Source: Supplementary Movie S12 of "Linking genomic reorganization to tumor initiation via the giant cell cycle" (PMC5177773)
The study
The authors give human ovarian cancer cell lines a single overnight (16–18 h) dose of paclitaxel, a drug that disables the mitotic spindle, return them to regular medium, and follow the polyploid giant cancer cells by live fluorescence time-lapse.

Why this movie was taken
It is one of a set following the cell cycle of paclitaxel-treated giant cells; this one concerns multinucleated giant cells. The cells are Hey cells (500 nM paclitaxel) carrying the FUCCI indicator: a red protein fused to Cdt1 and a green protein fused to geminin. In the ordinary cell cycle, nuclei are red in G1, yellow at the G1-to-S transition, green in S, G2 and early M, and colourless from late M to early G1. Single panel, one frame every 15 min, 52.5 h in total. The methods say cell-cycle recordings began on recovery day 1; the start is not given for this movie separately. No clock or scale bar is visible in the frames supplied.

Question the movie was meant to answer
How do the FUCCI colours of the nuclei in treated multinucleated cells change over time, and do the cells or their nuclei divide?

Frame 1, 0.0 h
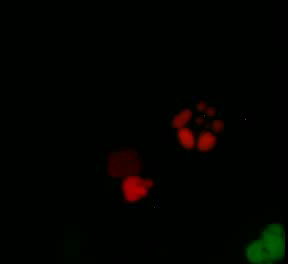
These are Hey ovarian cancer cells recovering from paclitaxel, which freezes microtubule dynamics so that the spindle cannot segregate chromosomes. Other work shows that such cells often slip out of mitosis undivided, and nuclear envelopes then re-form around scattered chromosome groups, leaving one cell with many unequal nuclei. The FUCCI probes report which degradation machinery is active: SCF-Skp2 removes the Cdt1 probe in S and G2, while APC/C removes the geminin probe from late mitosis through G1. The movie tests whether these nuclei still cycle, whether they do so together, and whether division follows.

At the start the nuclei are in different states. One cluster, probably a single cell, holds three large nuclei and four micronuclei in a ring, the smallest near its centre. Cdt1 dominates in all of them, but a trace of geminin, about a tenth of the Cdt1 signal, is already present, so they share a late-G1-like state, as expected if they share a cytoplasm; the dimmer micronuclei may simply be smaller or import less probe. A neighbouring lobed nucleus is also strongly Cdt1-positive, with no measurable geminin, beside a faint, diffuse Cdt1 body that could be a weakly expressing or out-of-focus cell. At the field's edge, a lobed or multinucleated cell carries geminin instead, placing it in S, G2 or early M. Cell borders are unlabelled, so which nuclei share a cell is inferred.

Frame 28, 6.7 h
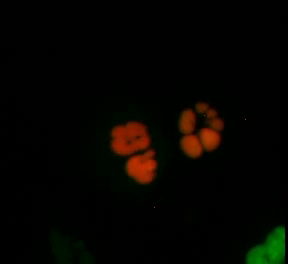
Both multinucleated cells are moving from G1 toward S phase, the ring cell first and with its nuclei in step. Its large nuclei and micronuclei gain geminin from the start, reaching about a quarter of the Cdt1 signal by 1 h, the mixed state of the G1-to-S transition. The neighbouring lobed pair begins about 2 h later: geminin is detectable in both its nuclei by 3 h and matches the ring's share of Cdt1 by about 6 h. Geminin accumulates once APC/C-Cdh1 is shut off, and Cdt1 persists until SCF-Skp2 takes over. The shared timing within the ring fits one cytoplasm supplying the same regulators to every nucleus.

The faint body noted earlier is now clearly a lobed nucleus; its dark spots are probably nucleoli or gaps between lobes. Its Cdt1 signal rises roughly threefold by 3 h, while its partner dims and recovers over the same hours, probably from shifting focus. The ring's nuclei also swell, their projected area growing by about half, and pack closer, consistent with growth before or during replication, although flattening could contribute.

The cell at the field's edge stays geminin-positive, so it has not exited mitosis. No nucleus or cell visibly divides.

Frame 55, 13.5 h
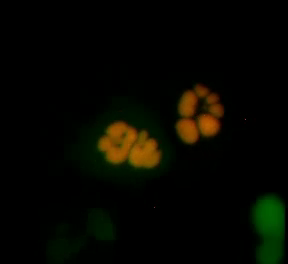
The lobed pair is advancing further into the G1-to-S transition and overtakes the ring at about 9.5 h. Geminin builds up steadily in both its nuclei, the lower slightly ahead until they match by about 12.5 h, while Cdt1 persists. A faint geminin haze now surrounds both, probably cytoplasmic probe, which supports one shared cell rather than the two suggested at the start. The ring's nuclei gain geminin together and level off after about 11 h, so timing is coordinated within each cell, not between them. Lingering Cdt1 need not mean a stalled S phase: an untreated Hey cell filmed with these probes kept its Cdt1 signal until mitosis and then divided.

The cell at the field's edge enters mitosis. At 10.75 h geminin still fills separate lobes; at 11.0 h it floods the whole spread cell, its peak halving while the total falls little, and by 11.25 h the cell is round. Nuclear envelope breakdown releases nuclear probe in just this way, and the untreated cell did the same before dividing. After 13.0 h the round body elongates, and by 13.5 h it pinches into two, as a cleavage furrow would do, although the field's edge cuts the view and blebbing remains possible. Nuclei in the pair deepen their lobes without separating.

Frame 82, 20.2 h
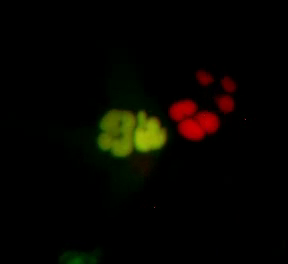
The ring cell turns back to a G1-like state without dividing. From about 15.5 h geminin drains from all its nuclei together and is essentially gone by 18.5-19 h, while Cdt1 stays and brightens. This takes about 3 h, whereas an untreated Hey cell cleared geminin within about 15 min at mitotic exit. The same three large nuclei persist, as do the micronuclei, with the smallest now close against the round one and no sign of envelope breakdown, so APC/C-Cdh1 has probably been reactivated in interphase. Damaged G2 cells do this through p21 in other work (PMC5418196). The nuclei enlarged while geminin was present, which fits replication, but neither probe measures DNA, so an aborted entry cannot be excluded. The micronuclei drift away from the large nuclei, which pack together.

The lobed pair goes the other way: Cdt1 declines relative to geminin, consistent with SCF-Skp2 engaging as S phase starts. Its two nuclei change together, neither leading consistently. Its geminin haze extends into broad processes, as in a spread, interphase cell.

The edge cell probably completes mitosis. Its two bodies fade together in place, to about a quarter by 13.75 h and to nothing by 14.0 h, while the pair keeps its geminin. APC/C activation at mitotic exit explains this better than departure, so the pinch at 13.5 h was probably cleavage, although the daughters are not seen afterwards.

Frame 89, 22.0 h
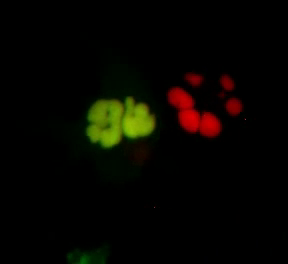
The lobed pair advances a little further into the S-phase-like state: geminin gains on Cdt1 in both nuclei, as expected while SCF-Skp2 is active and APC/C-Cdh1 stays off. The nucleus farther from the ring is slightly ahead of its partner, but both rise together, fitting one cytoplasm driving both. Cdt1 remains, as it also does in an untreated cycling Hey cell, so the probe neither establishes nor rules out replication. Both nuclei keep their lobes, with no sign of mitotic entry.

The ring cell holds its G1-like state, with Cdt1 strong and no visible geminin, so the reset looks sustained. Its three large nuclei slide from a compact trio into a bent row, probably moved by recovered microtubules or actin, without dividing. The tiny fourth micronucleus parts visibly from the round one by 21.5 h. It was a separate body near the ring's centre in the first hours and later lay against the round micronucleus, so this is the end of an overlap or contact, not budding.

Patchy geminin at the opposite edge lies where a faint geminin-positive neighbour has been present since the start, so it is probably that cell or another nearby, not the one that went through mitosis.

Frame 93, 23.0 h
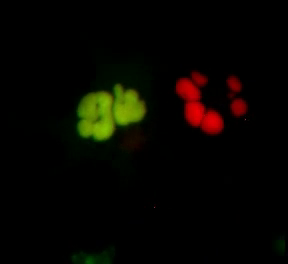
The cell with the lobed pair is probably migrating away from the ring cell while its cycle state holds. Both nuclei shift steadily together, keeping their lobes and spacing. The faint geminin haze behind them narrows while the haze ahead persists, as expected if the trailing cytoplasm is retracting. This joint movement strengthens the case for one shared cell and suggests that its cytoskeleton is working again after paclitaxel. Their mix of geminin and Cdt1 changes little beyond frame-to-frame variation, so they remain S-like. A very faint Cdt1 signal beneath the nearer nucleus travels with them; it could be an out-of-focus nucleus, an attached neighbour or autofluorescent cytoplasm.

The ring cell stays G1-like, with strong Cdt1 and no visible geminin. Its large nuclei tilt into a steeper row, and one micronucleus moves against the outermost large nucleus. They still have a boundary between them, so this is contact or overlap, not demonstrated fusion.

A weakly geminin-positive cell probably enters at the far edge. No division is visible.

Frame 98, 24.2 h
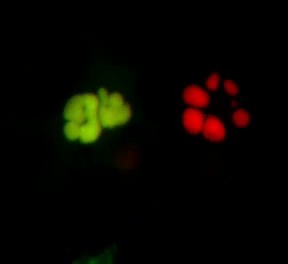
The ring cell rearranges its nuclei while its G1-like state holds, with Cdt1 strong and no geminin visible. The micronucleus that touched the outermost large nucleus swings round and pulls clear by about 23.8 h, so their contact was not fusion. That large nucleus also draws away from its neighbour, and the two larger micronuclei on the opposite side spread apart, restoring a more open ring around a nucleus-free centre. No nucleus divides. In other multinucleated cells, dynein and microtubules organise nuclei around centrosomes; similar forces probably act here, but neither is labelled.

The cell with the lobed pair keeps moving away from the ring, most clearly after 23.5 h. Its nuclei retain their lobes, spacing and mixed geminin–Cdt1 state, so this motility accompanies no detectable cycle transition. The faint Cdt1 body now falls behind and separates from the pair, correcting the earlier impression that it travels with them; an out-of-focus neighbouring cell is more likely, though a trailing part of the same cell remains possible.

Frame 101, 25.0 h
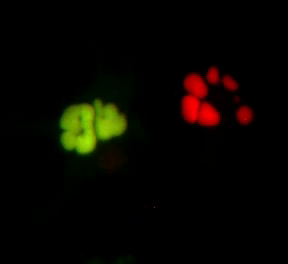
The ring cell repacks its nuclei while its G1-like state holds: every nucleus keeps Cdt1 and none regains visible geminin. Mostly between 24.2 and 24.5 h, the three large nuclei move together faster than the micronuclei, then slow. The outermost one closes the gap with its neighbour, so its earlier retreat was temporary. The middle nucleus narrows, and its border with the lower one flattens, as expected when soft nuclei press together; the boundaries persist, giving no evidence of fusion. The round micronucleus ends farther from the large nuclei, so the pull is uneven, probably from cytoskeletal forces or cell-shape change.

The lobed pair travels the opposite way, which argues against stage drift, and keeps its lobes and mixed geminin–Cdt1 state. The faint Cdt1 body dims and comes close beneath the pair again, weakening the previous claim that it had separated. The geminin-positive edge cell largely leaves the field or dims. No division is visible.

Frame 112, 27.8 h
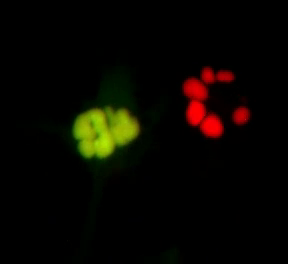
The ring cell unpacks its nuclei while staying G1-like, with strong Cdt1 and no visible geminin. The crowded trio stretches into a row by about 26.5 h, then bends into an open arc as the lowest nucleus swings toward the round micronucleus. The pressed middle and lower nuclei regain rounded outlines and a clear boundary, further evidence that they never fused. The tiny micronucleus dims, perhaps by leaving focus. Repeated packing and spreading suggest fluctuating cytoskeletal forces rather than progress toward division.

The cell with the lobed pair reverses and drifts back toward the ring, so its earlier migration away was not sustained. Its geminin haze strengthens in a broad process and outlines a long, thin one on the opposite side, as in an adherent interphase cell pulled in several directions. Its nuclei crowd closer and their cleft blurs, probably through overlap. Geminin may be slipping relative to Cdt1, but the shift is too slight to call cycle reversal. The faint Cdt1 body almost disappears. No division is visible.

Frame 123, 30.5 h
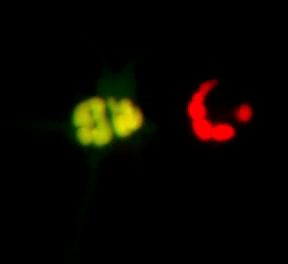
The lobed pair now seems to be turning back from its S-like state, although so far only Cdt1 changes. Cdt1 gains on geminin in both nuclei together, neither leading, while geminin itself stays close to its peak until 30.5 h. Weakening SCF-Skp2 activity would let Cdt1 build up like this, but the ring cell's Cdt1 brightens over the same hours, so imaging may contribute. APC/C-Cdh1 has not visibly recovered: geminin is barely reduced and the haze and processes persist. The cleft between the nuclei reopens, so their crowding was overlap, not fusion.

The ring cell stays G1-like, with bright Cdt1 and no geminin. Its two upper micronuclei overlap and part again by 30 h, then within half an hour they and the three large nuclei press into a nearly continuous crescent with a tapered tip. Contraction or cytoskeletal pulling around the nucleus-free centre could squeeze soft nuclei this way; in other cells, nuclei formed by mitotic slippage are softer and are deformed by microtubules (PMC13672370). Signal saturation may hide their borders, so fusion is not shown. The round micronucleus stays apart. No division is visible.

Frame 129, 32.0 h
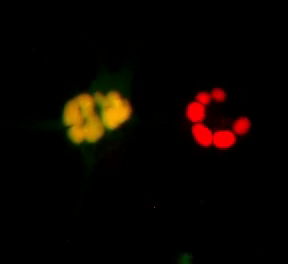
The cell with the lobed pair is clearly returning toward a G1-like state. Geminin itself now falls, from about 31 h, and its ratio to Cdt1 drops from near 1 to 0.7 by 32 h in both nuclei at once, while the haze in its processes thins. The two nuclei stay in step throughout, as one cytoplasm would impose. Both keep their lobes, with no sign of envelope breakdown. As in the ring cell earlier, APC/C-Cdh1 has probably reactivated in interphase. Whether DNA was replicated first cannot be read from these probes, because residual Cdt1 is also seen in an untreated Hey cell that goes on to divide.

The ring cell stays G1-like while its nuclei spring apart. By 30.8 h the upper micronuclei pull clear of the large nuclei, the nearest of which is briefly dented and then rounds up by 31 h. The crescent was therefore compression or overlap, not fusion. Three large nuclei and three micronuclei then settle into an open ring, the round micronucleus now close to the lowest nucleus, probably held around a shared cytoskeletal centre.

A geminin-positive cell appears at the field's edge at 32 h. No division is visible.

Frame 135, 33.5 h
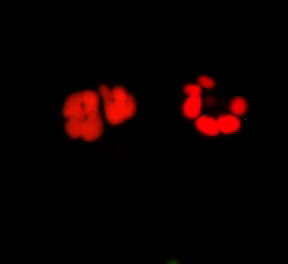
The cell with the lobed pair is completing its return to a G1-like state without dividing. Geminin drains steadily from both nuclei together and is almost undetectable by 33.5 h, while Cdt1 persists. The haze in its processes fades too, so loss occurs throughout the cell rather than by leakage from one nucleus. This fits APC/C-Cdh1 destroying geminin in interphase: the lobes stay intact, the cell shows no rounding, and clearance takes over two hours, whereas the edge cell and an untreated Hey cell each lost geminin within about half an hour as they left mitosis. Both multinucleated cells have now gained and lost geminin without mitosis. Whether they replicated DNA, as in an endocycle, or aborted entry cannot be told from these probes.

The ring cell stays G1-like. Its two lower large nuclei press together, and by 33.5 h a micronucleus overlaps or abuts the uppermost large nucleus; given earlier separations, fusion is unproven. A faint Cdt1 spot in the centre may be the tiny micronucleus out of focus.

The geminin-positive edge cell extends a tapered portion into the field, then withdraws after 33 h, probably by moving.

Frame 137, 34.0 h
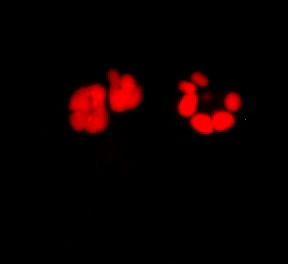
The lobed pair finishes its reset. The last trace of geminin drains from both nuclei together by 34 h, leaving only Cdt1, as expected if APC/C-Cdh1 is now fully active. Both multinucleated cells therefore sit in the same G1-like state, reached about 15 h apart, again without division.

Within the pair, the nearer nucleus slides past its partner before the farther one follows, and its thin, dimmer lobe projects further, probably because cytoskeletal pulling deforms a soft nucleus; a micronucleus overlapping it is also possible. The pair and the ring also draw closer. Opposite directions suggest cell movement, although a shared shift late in the interval could include stage drift.

In the ring cell, the waist between micronucleus and uppermost large nucleus sharpens, and so does the notch between the lower two, favouring contact over fusion. The faint central Cdt1 spot travels with the ring, strengthening its reading as a micronucleus. The geminin-positive edge cell fades or leaves.

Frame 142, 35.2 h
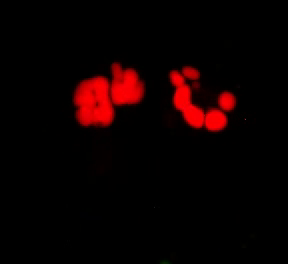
The multinucleated cells hold their shared G1-like state: both keep strong Cdt1, and geminin does not return in either. Cdt1 seems to rise in the lobed pair, as expected if the probe accumulates once SCF-Skp2 activity is low, but signal fluctuation could explain part of it. The pair's nuclei keep their lobes and press closer together.

The ring cell repositions its nuclei without dividing. The lower two large nuclei, pressed together since 33.5 h, part gradually until a gap is clear by 35 h; the outer one rounds up, so they never fused. The middle nucleus meanwhile closes against the uppermost, and the attached micronucleus swings into line with them, still behind a waist. The whole ring drifts away from the pair until about 34.8 h, then back, while the pair moves little, favouring cell movement or cytoskeletal pulling over stage drift.

The tiny micronucleus moves from the ring's centre toward the upper micronuclei. A geminin-positive cell just reaches the field's edge at 35.2 h.

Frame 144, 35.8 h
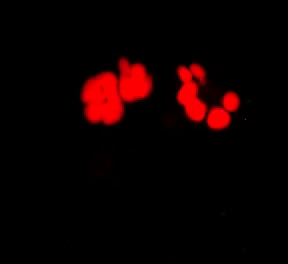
The multinucleated cells keep their shared G1-like state while mechanical forces rearrange their nuclei: Cdt1 stays strong in both and no geminin returns, so neither shows a new attempt at S phase. The lobed pair glides steadily toward the ring as one unit, keeping its lobes and spacing. The ring's upper micronuclei travel a similar distance the same way, but its lower nuclei move much less, and the faint Cdt1 patch between the cells barely shifts. Stage drift alone therefore does not explain the motion; migration and cytoskeletal pulling probably do.

The ring's elongated middle nucleus shortens and pushes closer to the uppermost one, opening a wider gap from the lowest, which now sits almost against the round micronucleus. The upper outer micronucleus tilts, and the tiny micronucleus joins its tip by 35.8 h. The tiny one lay against the round micronucleus earlier and parted from it near 21.5 h, so another contact or overlap is likelier than fusion. The geminin-positive edge cell is gone by 35.5 h. No division is visible.

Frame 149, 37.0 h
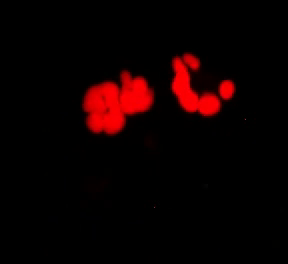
Both multinucleated cells remain G1-like, with strong Cdt1 and no returning geminin, so neither attempts another S-phase entry. Forces on the nuclei still reshape the ring cell. Its inner upper micronucleus pulls away from the uppermost large nucleus around 36.2 h, then presses back by 36.5 h. The tiny micronucleus also parts from its neighbour's tip by about 36.0-36.2 h before becoming indistinct, so neither earlier contact was fusion. The lowest large nucleus closes on the middle one, reaching it by 37 h as it leaves the round micronucleus behind, and a curved chain forms.

In the lobed pair, the farther nucleus deepens its clefts, making about four lobes distinct. This could reflect envelope deformation or several closely packed nuclei; with no geminin and no breakdown, it does not look like division. After 36.2 h the pair and ring move in opposite directions, the ring fastest after 36.8 h, so stage drift alone cannot explain both. The faint Cdt1 patch between them moves toward the pair's underside, away from the ring.

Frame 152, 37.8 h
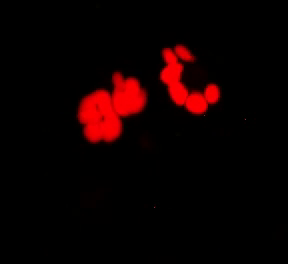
The ring cell is still being reshaped from within, while both multinucleated cells remain G1-like: Cdt1 stays strong and no geminin returns. Its upper nuclei move outward as the round micronucleus moves inward, curving the chain around its nucleus-free centre. That micronucleus nears the lowest large nucleus, drops back by 37.5 h, then catches up abruptly by 37.8 h, so being left behind was temporary. Notches deepen between the uppermost and middle nuclei, and between the uppermost and its attached micronucleus, further favouring contact over fusion. The outer upper micronucleus now tapers at its tip, perhaps from stretching or overlap with the tiny one.

The lobed pair pivots: its farther nucleus slips away from the ring's upper end while the nearer one shifts mostly sideways, with all lobes retained. A common sideways component could be stage drift, but these unequal motions probably reflect migration and cytoskeletal pulling. Neither cell nor any nucleus divides.

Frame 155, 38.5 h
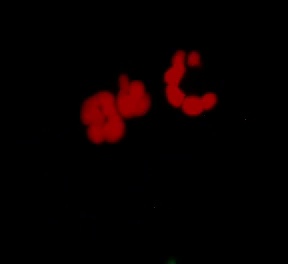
Both multinucleated cells remain G1-like, with Cdt1 in every nucleus and no visible geminin. The abrupt Cdt1 drop at 38.5 h affects every nucleus in both cells, and fixed background specks dim too, so it is probably an exposure or display change rather than SCF-Skp2 starting to destroy the probe for S phase.

The ring cell partly swivels its nuclei around the nucleus-free centre: its upper micronuclei move one way while the lower large nuclei and round micronucleus move the other, as cytoskeletal pulling could produce. The round micronucleus tilts and presses broadly onto the lowest nucleus. The outer upper micronucleus shortens mostly by 38.0 h and rounds up, leaving a small, dim point at its edge; this favours overlap with the tiny micronucleus over simple stretching. The notch between the uppermost and middle nuclei stays, again arguing against fusion.

The lobed pair shifts toward the ring with its lobes unchanged. A geminin-positive cell reaches the field's edge from 38.0 h. No division is visible.

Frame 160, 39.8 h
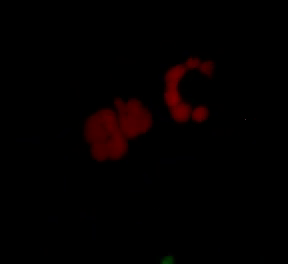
Both multinucleated cells remain without visible geminin, so nothing shows a new S-phase entry. Cdt1 keeps fading unevenly in every nucleus, more in the lobed pair than in the ring. Simultaneous loss in two separate cells still favours an imaging cause, but the larger drop in the pair could include real probe loss, or display saturation may have hidden an earlier difference.

The ring cell swivels its nuclei around the nucleus-free centre, its upper micronuclei moving away from the pair and its lower nuclei toward it, as cytoskeletal pulling could produce. The inner upper micronucleus bends over and almost detaches from the uppermost large nucleus, while the round micronucleus clears the lowest by 39.5 h, so that broad contact was not fusion. The middle nucleus thins into the arc.

The pair travels steadily together, and its thin lobe draws down beside the nearer nucleus. The geminin-positive edge cell withdraws, then re-enters from 39.5 h. No division is visible.

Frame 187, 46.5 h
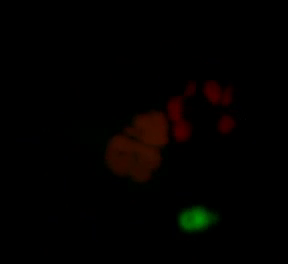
The cell with the lobed pair begins a second S-phase attempt, about 12 h after its reset and without an intervening division. Geminin is barely detectable by 45.5 h, then clear in both nuclei by 46.5 h over persisting Cdt1, as expected when APC/C-Cdh1 shuts off again. The near-simultaneous rise fits one cytoplasm. This cell therefore oscillates rather than arresting permanently in G1, although DNA replication remains unproven.

The pair reaches the ring cell by about 44 h, yet the ring's nuclei stay geminin-free, so contact does not synchronise them and their cytoplasms are probably still separate. Cdt1 dims in both cells, so bleaching or imaging could contribute.

The ring's uppermost large nucleus breaks from the chain by 42 h, and the round micronucleus moves far outward after 43 h. A faint body then appears between the uppermost and middle nuclei, probably a displaced upper micronucleus, though a bleb is possible.

The geminin-positive edge cell enters fully by 44.2 h, tapered as if migrating, in S, G2 or early M. No division is visible.

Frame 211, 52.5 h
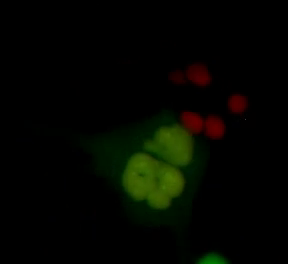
The cell with the lobed pair carries its second S-phase attempt forward, still without dividing. Geminin builds in both nuclei together and steadily, until it about equals Cdt1 at 51.25 h, as expected with APC/C-Cdh1 off. The further jump by 51.5 h is probably mostly imaging, because the unrelated edge cell brightens by nearly the same factor in that frame. The pair's nuclei also enlarge, their projected area growing by roughly a fifth by 51 h, as nuclei do when they replicate; an untreated Hey nucleus likewise grew as geminin rose. The returning geminin haze outlines a broad, spread interphase cell, and every lobe persists. Replication is not measured directly, but a second geminin rise with nuclear growth after an undivided reset fits endocycling.

The ring cell stays G1-like even where its nuclei adjoin the pair, again arguing for separate cytoplasms. Its two nearest nuclei swing around the border as the pair advances. The micronucleus beside the uppermost large nucleus disappears by 46.75 h, probably through overlap or defocus; fusion is unproven.

The geminin-positive edge cell remains one body, its internal bands smoothing by 50.5 h, and has largely left by 52.5 h. No cell or nucleus visibly divides.

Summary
Paclitaxel can leave undivided cells with many nuclei, whose cycle state FUCCI reads as a balance between SCF-Skp2 (removes the Cdt1 probe) and APC/C (removes the geminin probe). Here two multinucleated cells began almost purely Cdt1-positive. Geminin rose from the first hour in the ring cell and from about 2-3 h in the lobed pair, together within each cell. The ring cell lost geminin between 15.5 and 18.5-19 h and then stayed G1-like to the end. The pair became S-like around 20-23 h, lost geminin between about 31 and 34 h, then began a second rise by 45.5 h that continued to 52.5 h. Each loss took about 3 h with nuclei intact, so APC/C was probably reactivated in interphase, without mitosis. A lobed cell at the field's edge behaved differently: it spilled geminin through the cell at 11.0 h, rounded, pinched in two by 13.5 h and lost geminin by 14.0 h, so it probably divided. In the two multinucleated cells the nuclei packed, swivelled and separated repeatedly, probably under cytoskeletal forces, and no division was visible.

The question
The movie answers this largely. The nuclei do change colour: almost only Cdt1 at 0 h, mixed with geminin in the pair at 23 h, with less geminin at 32 h, Cdt1 only at 37 h, and mixed again at 52.5 h. The ring cell made one shorter excursion, back to Cdt1 only by 19 h. Nuclei within a cell change nearly together. Neither cell divided, nor did its nuclei. Cdt1 never cleared, but it also persisted in an untreated Hey cell that went on to divide, so this does not argue against replication. Nuclei grew mainly while geminin was present, which favours endocycles, the authors' own reading; DNA was not measured, so aborted S phases remain possible. The edge cell probably divided, but its products could not be followed. Only two cells are followed throughout, and borders are unlabelled.

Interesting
1. Nuclear growth follows geminin. The ring's nuclei roughly double in total projected area by about 20 h, then stop growing once geminin is gone. The pair's nuclei nearly double between 3 and 22 h, change little up to 45 h, and grow by a further quarter or so by 51 h. This would suit rounds of DNA gain. Confidence is moderate, because spreading, focus or changing brightness can alter outlines. EdU pulses with DNA-content imaging and confocal volumes would test it.

2. Cells from the same treatment diverge: one resets early and stays G1-like for over 30 h, one re-enters without dividing, and one probably goes through mitosis. Different damage or p21 levels could set these fates; in drug-treated breast cancer cells, high p21 favours endocycling and low p21 permits mitotic entry (PMC12871375). The divergence is clear, the cause a guess. Live p21 and CDK2 reporters, with p21 knockdown, would test it.

3. The ring's micronuclei follow the large nuclei's geminin rise and loss, and adjoining cells stay out of step after contact. Micronuclei may therefore retain import and respond to shared cytoplasmic regulators, although in other drug-treated cells they can cycle out of step with the main nucleus (PMC12871375). Confidence is fairly high for synchrony and low for envelope integrity. An NLS reporter, a membrane marker and micronuclear EdU would test it.

